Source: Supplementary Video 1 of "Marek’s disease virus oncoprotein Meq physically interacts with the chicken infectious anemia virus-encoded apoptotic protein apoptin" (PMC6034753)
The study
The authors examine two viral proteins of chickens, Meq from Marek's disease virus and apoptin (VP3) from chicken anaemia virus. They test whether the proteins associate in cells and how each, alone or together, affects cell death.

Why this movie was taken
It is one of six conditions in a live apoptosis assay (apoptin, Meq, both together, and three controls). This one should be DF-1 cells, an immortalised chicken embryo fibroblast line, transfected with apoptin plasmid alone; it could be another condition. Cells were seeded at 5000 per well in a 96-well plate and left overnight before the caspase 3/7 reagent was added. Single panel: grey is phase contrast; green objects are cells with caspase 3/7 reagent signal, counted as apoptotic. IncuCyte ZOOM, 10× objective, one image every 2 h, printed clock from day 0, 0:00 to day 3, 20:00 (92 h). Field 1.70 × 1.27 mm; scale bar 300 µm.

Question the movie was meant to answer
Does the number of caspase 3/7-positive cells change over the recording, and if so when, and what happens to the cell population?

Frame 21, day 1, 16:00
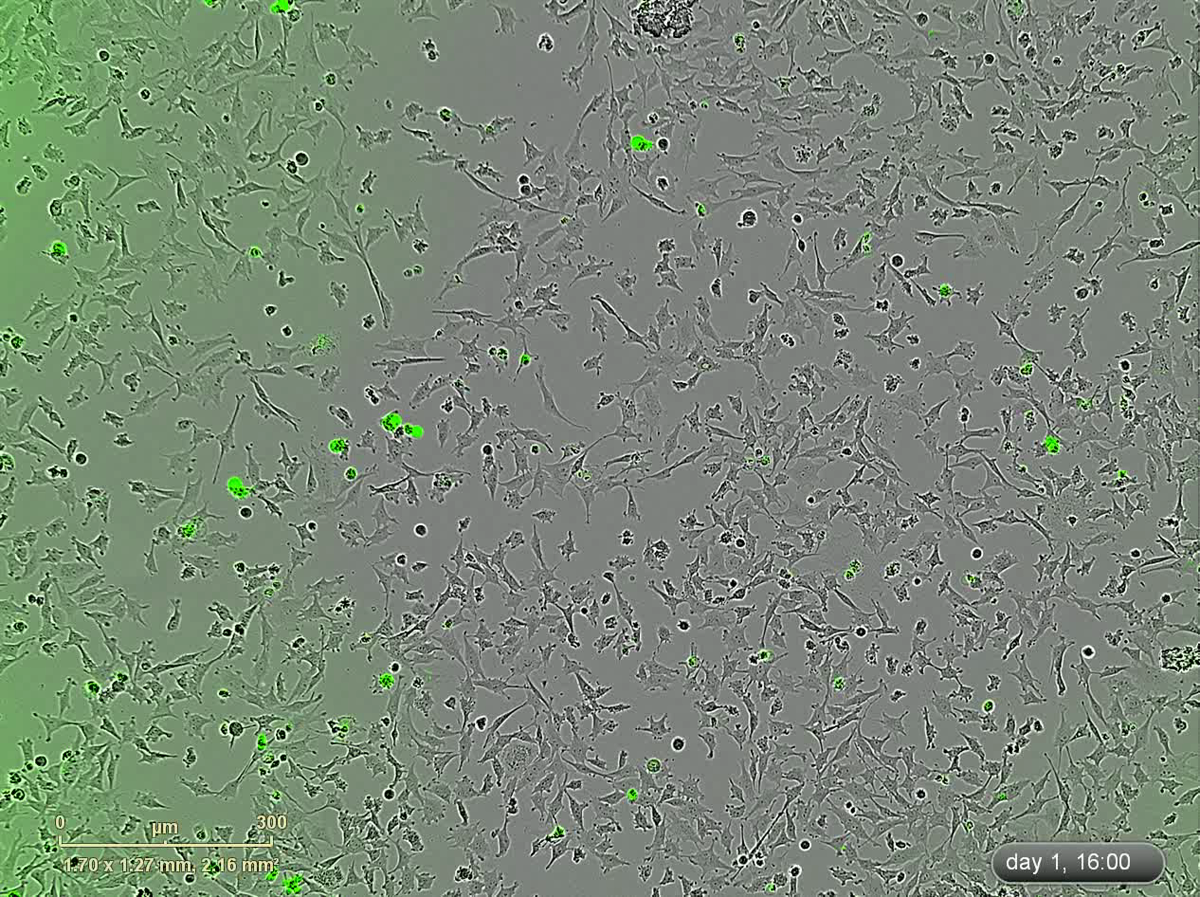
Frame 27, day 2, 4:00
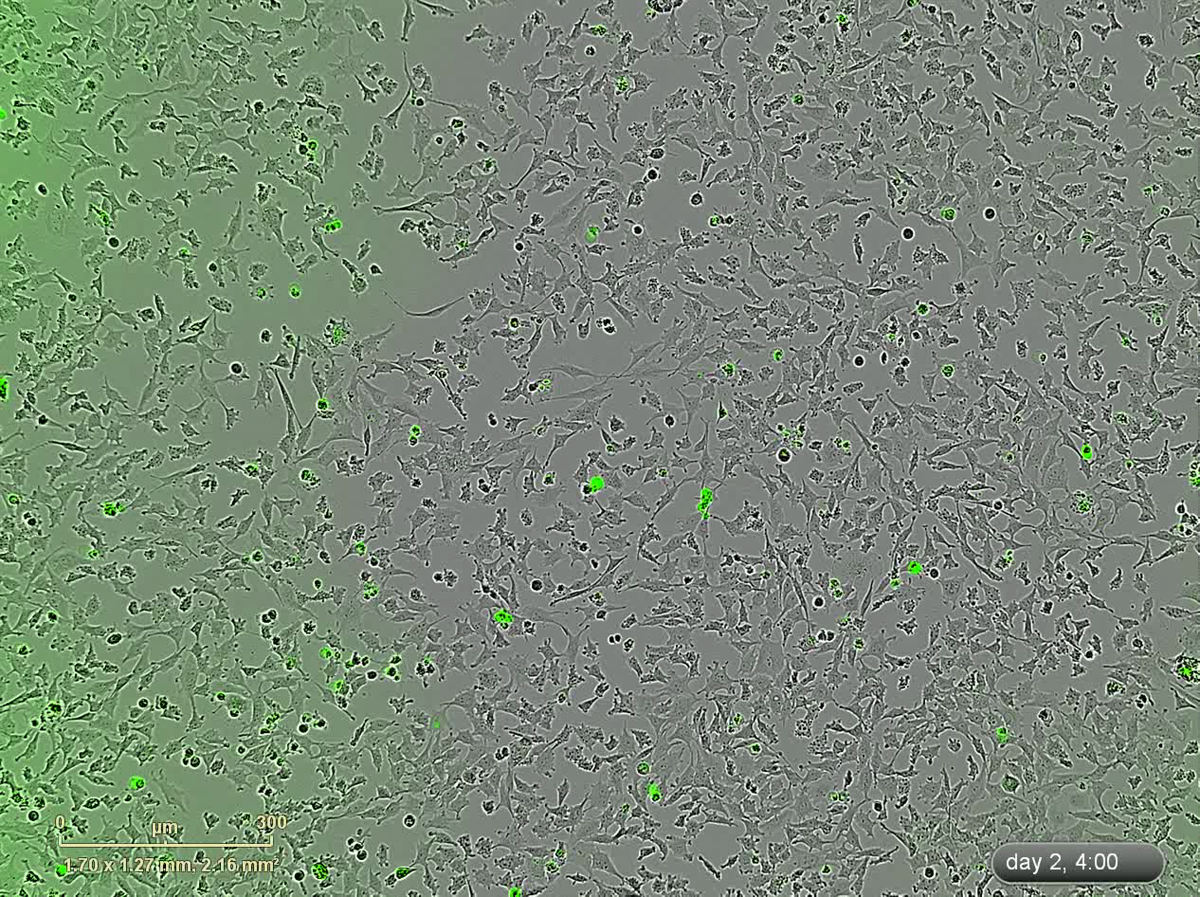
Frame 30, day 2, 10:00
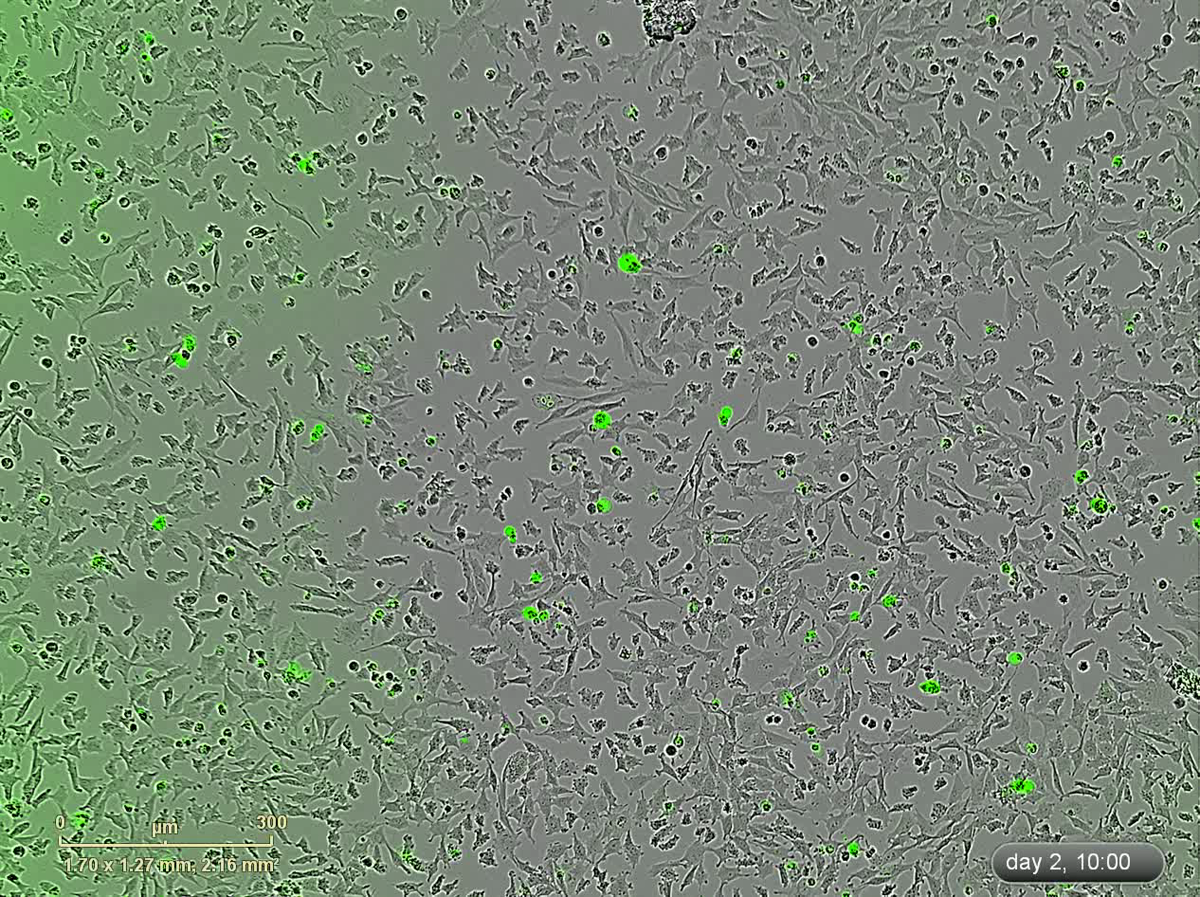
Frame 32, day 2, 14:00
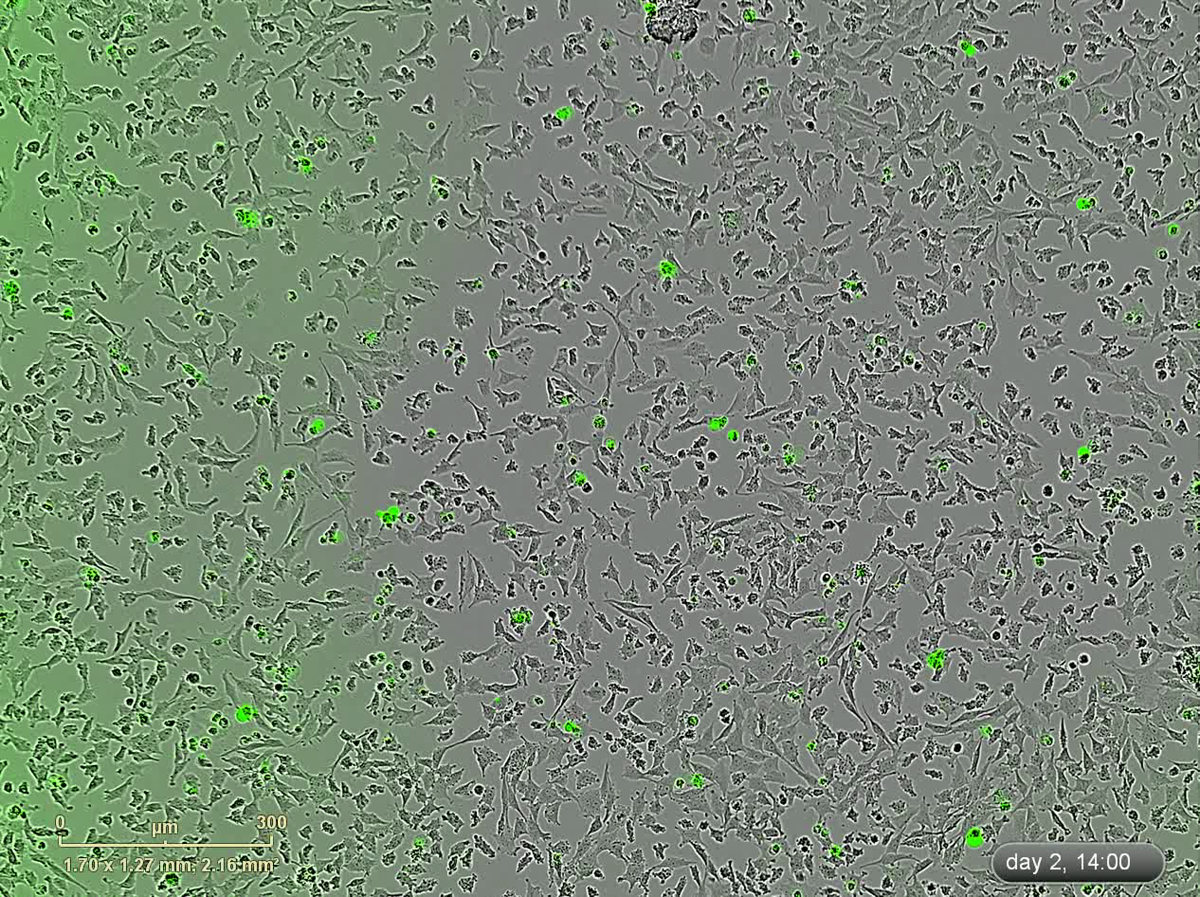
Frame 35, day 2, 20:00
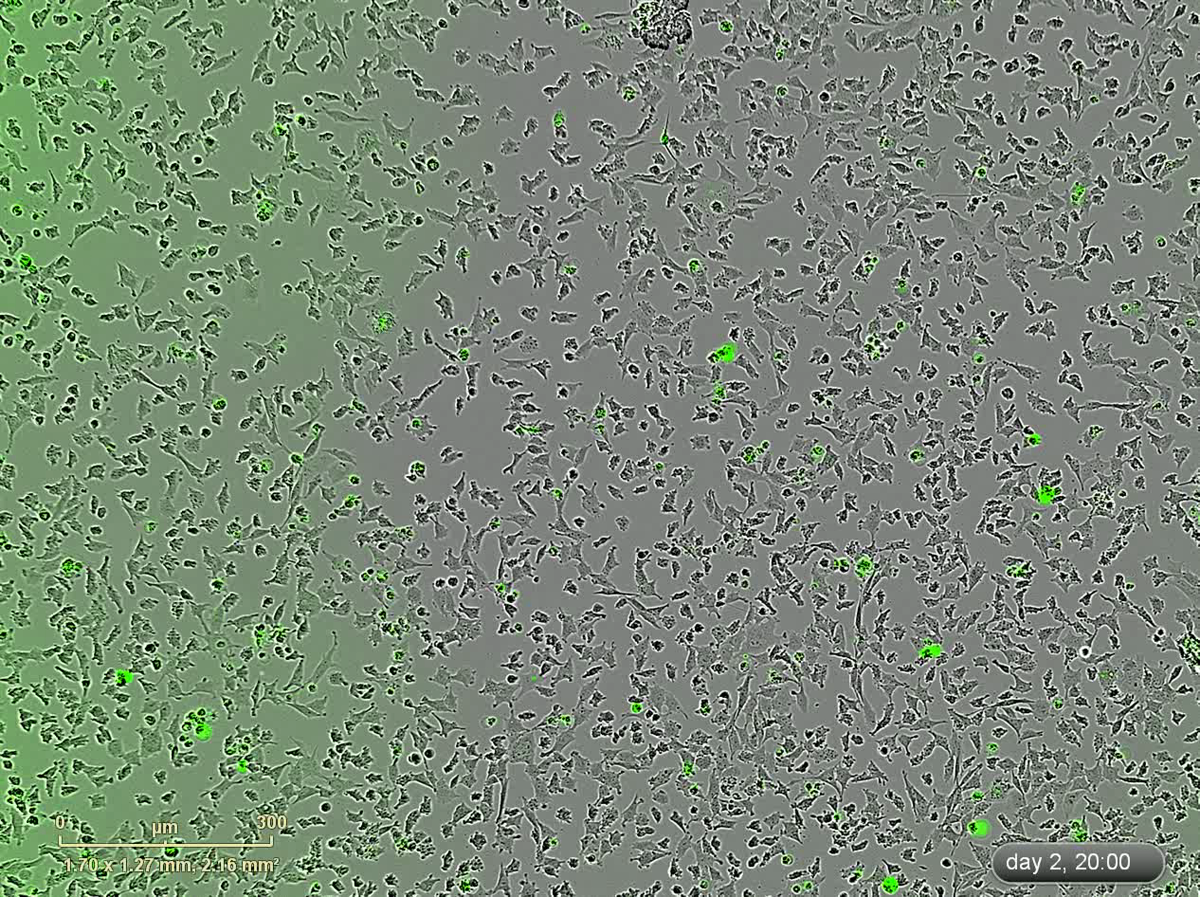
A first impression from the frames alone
A granular caspase-positive patch may persist for about 56 h on one slowly moving cell, far longer than the notes record. Frames: the granular patch that appears at day 1, 12:00 can be matched in nearly every sampled close-up through day 2. A similar speckled patch lies along the same slow path through day 3, 20:00, shifted by very roughly 100-150 µm while the fixed aggregate at the upper edge barely moves. Identity is least certain around day 3, 0:00-2:00, when a second granular patch appears nearby, and the sheets omit some frames. Established: free apoptotic debris normally disperses or detaches, and fibroblasts can engulf dead cells. Inference: the granules travel with a living host. They could be engulfed labelled DNA that is poorly digested, labelled material stuck to the host, or the host's own sublethal caspase activation with survival. The last would mean that a weak positive is not always a death.

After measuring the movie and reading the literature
A living cell carries the death label for days
One broad, attached chicken cell gains granules of a fluorescent cell-death dye within a single two-hour interval and keeps them for the remaining 56 hours while it moves and changes shape; a few similar cells are seen in wells without the viral proteins, but where the label comes from was not seen for this cell.

A cell that turns green in a caspase assay is normally counted as dying. Here one weak, granular positive is a spread, attached cell that keeps its label for days. This rests on 1 cell followed in 29 of 29 frames (56 h).

What cannot be settled comes first. No nuclear marker, depth or pH label exists, and frames are 2 h apart, so whether the label lies inside the cell is untested. The one donor test that could be run went against simple engulfment: no green object lay within 138 um of the site at frames 16-18.

What is seen is firm. The site has no green in frames 10-18 and is strongly labelled at frame 19; the signal halves in 4 hours, then holds roughly level while it compacts. It drifts 148 um net. The largest step, 31 um, falls at frames 37-38, close to the moment the first reader doubted, but the second patch is about 100 um away and visible at the same time. The host is a thin, broad cell present before the label; with the label it partly rounds and is spread again at frames 27-28. By the end it is compact and granular but attached, as neighbours also shrink. Its health on day 3 is unknown.

Similar cells were seen by eye in 3 of 5 other movies: three sites in the transfection control, one in the Meq well, one faint case in the caspase control. So the viral proteins are not needed. In the transfection control, 2 of 2 sites followed frame by frame have a bright labelled body nearby beforehand. Both are imperfect: at one the signal rises after the bright body has gone, and at the other a new bright mass confuses the later frames.

Uptake of a dead neighbour's labelled material is still the best reading, about 55%. Fibroblasts are known to take up apoptotic cells (PMC3344932), and caspase-activated label stays visible in macrophages after uptake (PMC7612538). The host's own caspase activation with survival, known in HeLa cells (PMC9942801), is the main rival: a lumpy rounded body stands in the host's place at frame 16, 6 h before the label, though that identity is inferred.

The paper reports only green object counts. Persistent carriers could be counted repeatedly, but my automatic count failed its mirrored-frame control and missed this cell, so I claim neither a frequency nor any effect on Figure 4. This is one well-tracked case of a known kind.

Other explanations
1) Host's own sublethal caspase-3/7 activation with survival, about 20%. For: no labelled donor near (0 of 1); whole zone labelled in one interval; possible rounding at frame 16, about 6 h before the label; late signal rise in the first s005 cell; survival after caspase activation is established in HeLa cells (PMC9942801). Against: granular pattern and not one clear nucleus, but without a nuclear marker this is weak. 2) Labelled debris stuck on the surface, about 12%. For: widefield 10x cannot tell inside from on top. Against: stays central for 56 h through shape changes. 3) Reagent or transfected DNA held in vesicles without caspase, about 10%. For: granular; host had dark granules before; seen in the transfection control. Against: onset only at 36 h; one faint case in s006, if that well truly has no plasmid (inferred from its name). 4) Several unrelated patches in succession or debris fixed to plastic, about 3%: frame-by-frame continuity is against it. 5) Autofluorescence: unlikely, since frames 10-18 show none.

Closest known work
Nearest opened: PMC3344932 (passages). Same: human primary fibroblasts take up apoptotic cells, DNA-containing material inside within 48 h, in 12-15% of fibroblasts. Differs: fixed cells and flow cytometry, added apoptotic cells, no caspase dye, no single-cell track. PMC7612538 (opened, passages): caspase-activated GFP followed into phagocytes; macrophages, minutes to hours. PMC9942801 (opened, abstract and significance passages): HeLa cells survive direct executioner-caspase activation. Not opened, abstracts only: PMC7461560 (time-lapse of fibroblasts taking up melanosome clusters and apoptotic melanocytes), PMC5712531 (review, non-professional phagocytes), PMC3324561 (amateur phagocytes digesting corpses). Left as new: only the one-cell record of 56 h with a caspase dye in DF-1; searches in checks did not return one.

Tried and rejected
Automatic linking of green objects (16 px limit) to count long-lived hosts: failed. Tracks of 24 h or more against the mirrored-frame control: main 17 v 12, s003 21 v 17, s004 12 v 10, s005 29 v 30, s006 8 v 7; it also missed the known 56-h track (longest in main 18 frames). Screen by low phase contrast at frame 30: cut std < 18 returned 0 of 399 candidates; the top 3 per movie (15 tiles rows) gave about 5 spread granular cells by eye, 0 of 3 in the main movie, so it missed the known positive. No frequency is claimed. Aggregate registration was too noisy to correct drift. A check failed on import and a check gave no output; both were rerun.

